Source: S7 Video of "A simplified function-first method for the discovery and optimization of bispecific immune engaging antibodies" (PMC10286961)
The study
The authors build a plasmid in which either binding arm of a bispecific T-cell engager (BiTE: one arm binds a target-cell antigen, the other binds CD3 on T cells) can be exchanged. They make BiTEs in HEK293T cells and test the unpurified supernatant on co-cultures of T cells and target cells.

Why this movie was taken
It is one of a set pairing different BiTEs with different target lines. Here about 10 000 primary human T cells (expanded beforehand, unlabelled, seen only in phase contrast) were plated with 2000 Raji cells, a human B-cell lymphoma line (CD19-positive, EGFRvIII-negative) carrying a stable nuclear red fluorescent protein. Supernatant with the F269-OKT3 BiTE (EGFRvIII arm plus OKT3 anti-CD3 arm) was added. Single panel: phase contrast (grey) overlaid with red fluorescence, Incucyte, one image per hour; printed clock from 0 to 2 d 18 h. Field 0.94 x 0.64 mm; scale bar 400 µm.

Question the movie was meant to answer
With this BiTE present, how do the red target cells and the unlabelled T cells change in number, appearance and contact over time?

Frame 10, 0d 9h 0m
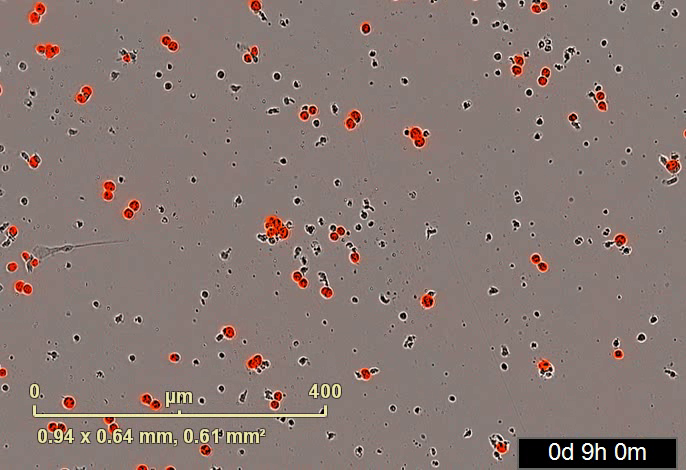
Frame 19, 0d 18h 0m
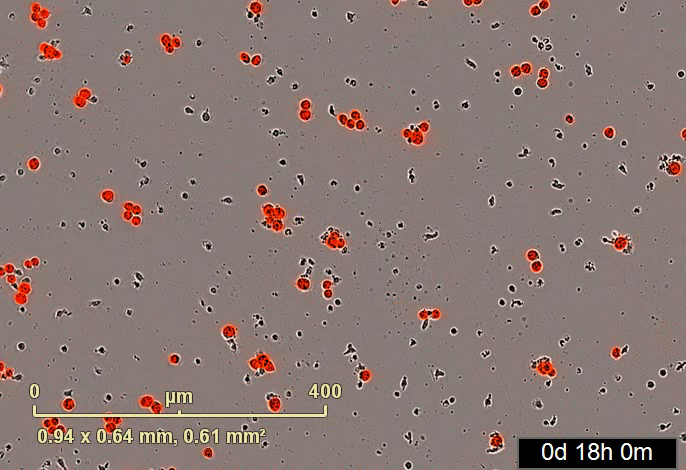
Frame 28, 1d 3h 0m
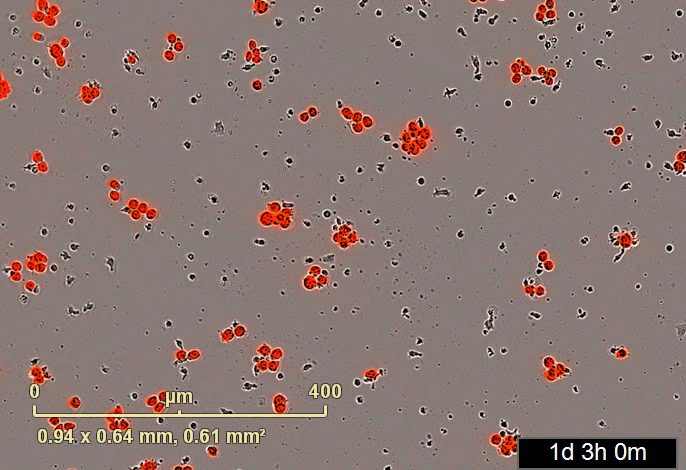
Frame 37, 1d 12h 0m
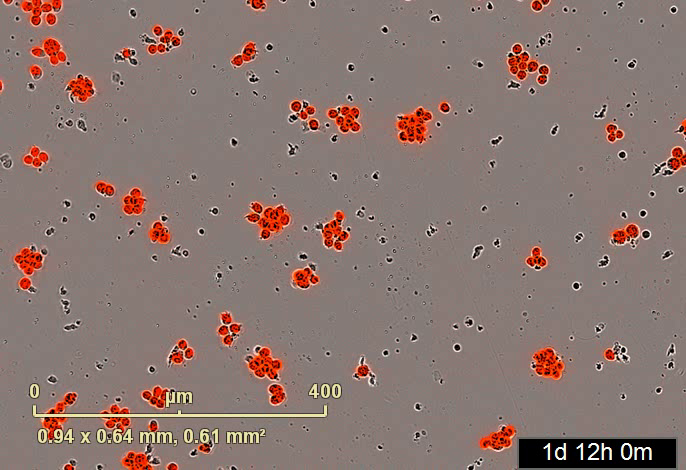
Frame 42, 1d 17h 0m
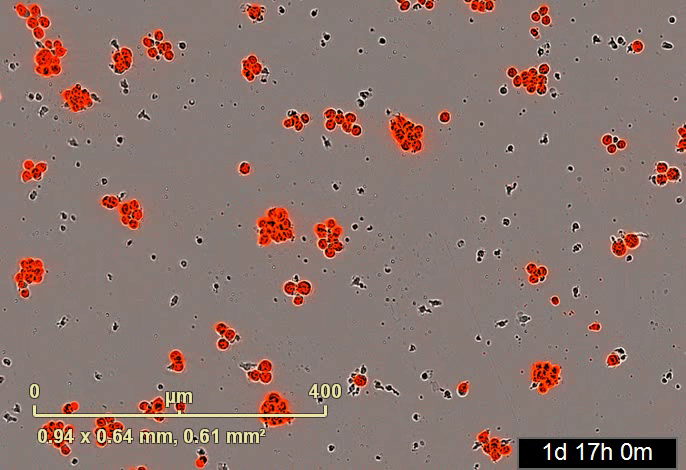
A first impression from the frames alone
One antigen-negative Raji cell stays undivided in a T-cell ring for about two days without being lysed. Seen: T cells touch this cell from about 4 h. It keeps a single reporter-positive nucleus while neighbours divide repeatedly, and T cells remain or are replaced around it until about 2d 13h. By 2d 16h the site shows about four nuclei with fewer T cells. Known: T-cell scanning without antigen usually lasts minutes to hours, and a lytic contact usually kills within hours, so this fits neither. Inference: it may be a non-lytic, growth-restraining contact (local IFN-gamma or TNF, sublethal granzyme, an alloreactive T cell), or a Raji that was already arrested or stressed and attracts T cells. If the late nuclei are its daughters, the arrest was reversible and tied to T-cell departure. Docking of neighbours is an equal alternative.

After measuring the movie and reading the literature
A T-cell-ringed lymphoma cell grows giant without dividing
One lymphoma cell that the added antibody cannot target stayed whole for about 57 hours with T cells clinging to it; it was not killed and kept growing to about 1.5 times its diameter, and was then replaced by several smaller cells, but whether the T cells delayed its division was not tested.

Not tested, and not testable here: whether the T cells caused the missing division, and whether the cell was polyploid. No well without T cells and no DNA or cell-cycle reporter is available.

Raji lack the antigen bound by this BiTE. One of the 37 red objects followed from frame 5 nevertheless carried T cells for 57 h without being killed or dividing. That observation holds. It arrives at frame 5 with two T cells attached and stays one red body to frame 62. The contact is a few T cells at first and a fuller ring after about frame 40.

The first reader missed that it grows, unevenly, from 13.0 to 19.4 um, about threefold in volume if spherical. Other compact Raji in the same late frames have medians of 12.4-13.6 um, and no more than three per frame are larger. Growth was not restrained; division was missing.

The ending is mixed. At frame 63 a 14.5 um cell lies against a body still 20.2 um wide, and a free cell nearby has gone: a neighbour docked. By frame 65 the giant body has given way to about three bodies, then four or five. Division of the giant is the simplest reading, but the bodies could not be separated and more docking is possible.

Did the T cells do it? Evidence against: five T-contacted Raji, chosen by eye, divided. A ringed cell at (616,240) enlarged to 20-23 um and divided at frame 31 with T cells still on it. A giant at (270,404), formed when two touching Raji became one, rounded up nearly T-free and turned into three or four bodies within an hour. A Raji with little contact stayed undivided for about 30 h before breaking up. Evidence for: in the same strips, single Raji without obvious T cells mostly became two by frames 8-12, but four T-contacted singles only at about frames 20-31. That reading is small, coarse and unblinded, yet it leans the other way. No viable cell with few T cells matched 57 h.

I favour an intrinsically abnormal, enlarging Raji with adherent, non-killing T cells (about 60%) over a T-cell-imposed delay (about 20%). The full pattern was found in none of three other Raji movies, which hold few trackable cells.

The paper plots only population growth for this condition, in Fig 3E and 4G. Giant-cell formation with return to division is known in irradiated Burkitt-type lymphoma. What is left as new is one example, of modest interest.

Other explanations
1. T cells delay or block division (IFN-gamma/TNF, sublethal granzyme, alloreactive clone), about 20%. For: 57 h overlap; a second ringed late divider (616,240); the leaning in a check given above. Against: growth was not restrained; 5 named contacted cells divided; (616,240) divided while ringed; (66,401) did not divide with little contact.
2. An enlarged or abnormal Raji attracts T cells (the first reader's second idea), as a causal claim about 10%. For: fuller ring as it grew, a second large ringed cell. Against: T cells were already on it at about 13 um; weak correlation r = 0.34 in a non-specific measure; (270,404) nearly T-free when largest.
3. Superposed, fused or replaced cells, about 10%. For: fusion-like event at (270,404) shows it can happen here; hourly sampling; the frame 46 jump; uneven diameters. Against: isolated single body, no red neighbour seen close by in the crops up to about frame 54.
4. Display swelling or focus: rejected by same-frame comparison.
5. All late nuclei are docked neighbours (a separate question from the above): true of the first; not excluded for some others. Against it as the whole story, the 20 um body is not seen as a single body after frame 64.

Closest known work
Nearest opened: PMC1351196. Irradiated p53-mutant lymphoma lines including the Burkitt line Namalwa arrest in mitosis, become endopolyploid giants, and some depolyploidise. Same: Burkitt-type giant cell and return to division. Differs: irradiation, cell-population assays over days, no T cells, not Raji.
PMC8410835 (opened): antigen-specific T cells deliver sublethal, reversible hits (nuclear-leak recovery median 49 min); killing of B lymphoma is described as yes/no. Same: non-lethal contact. Differs: cognate antigen, reporters, no giant cells.
Abstracts only: PMC6721694 (heat-induced polyploid cells and multipolar division), PMC9957731 (time-lapse of giant cancer cells), PMC6267596 (drug-induced polyploid DLBCL).
Left as new: only the single example of an untreated-by-radiation, antigen-negative Raji carrying T cells for 57 h while enlarging. Searches for this combination found nothing, but they covered titles and abstracts of open papers only.

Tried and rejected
Automated T-contact score: failed its own control, giving 36-98 um2 for the little-contacted (66,401), because it catches the Raji's dark rim; contact is judged by eye. Watershed of frames 64-66 failed, so no daughter count or volumes. Tracks in S6 and S8 were lost or jumped, so no division rate. The idea that all late nuclei are daughters was dropped after the docking test. Edge cell (256,4) not counted: cut off, cluster-like in frames 44-48. (203,455) not counted: unreliable track. A blinded comparison of division times in contacted and uncontacted cells was not done, and the coarse strips lean against my reading.

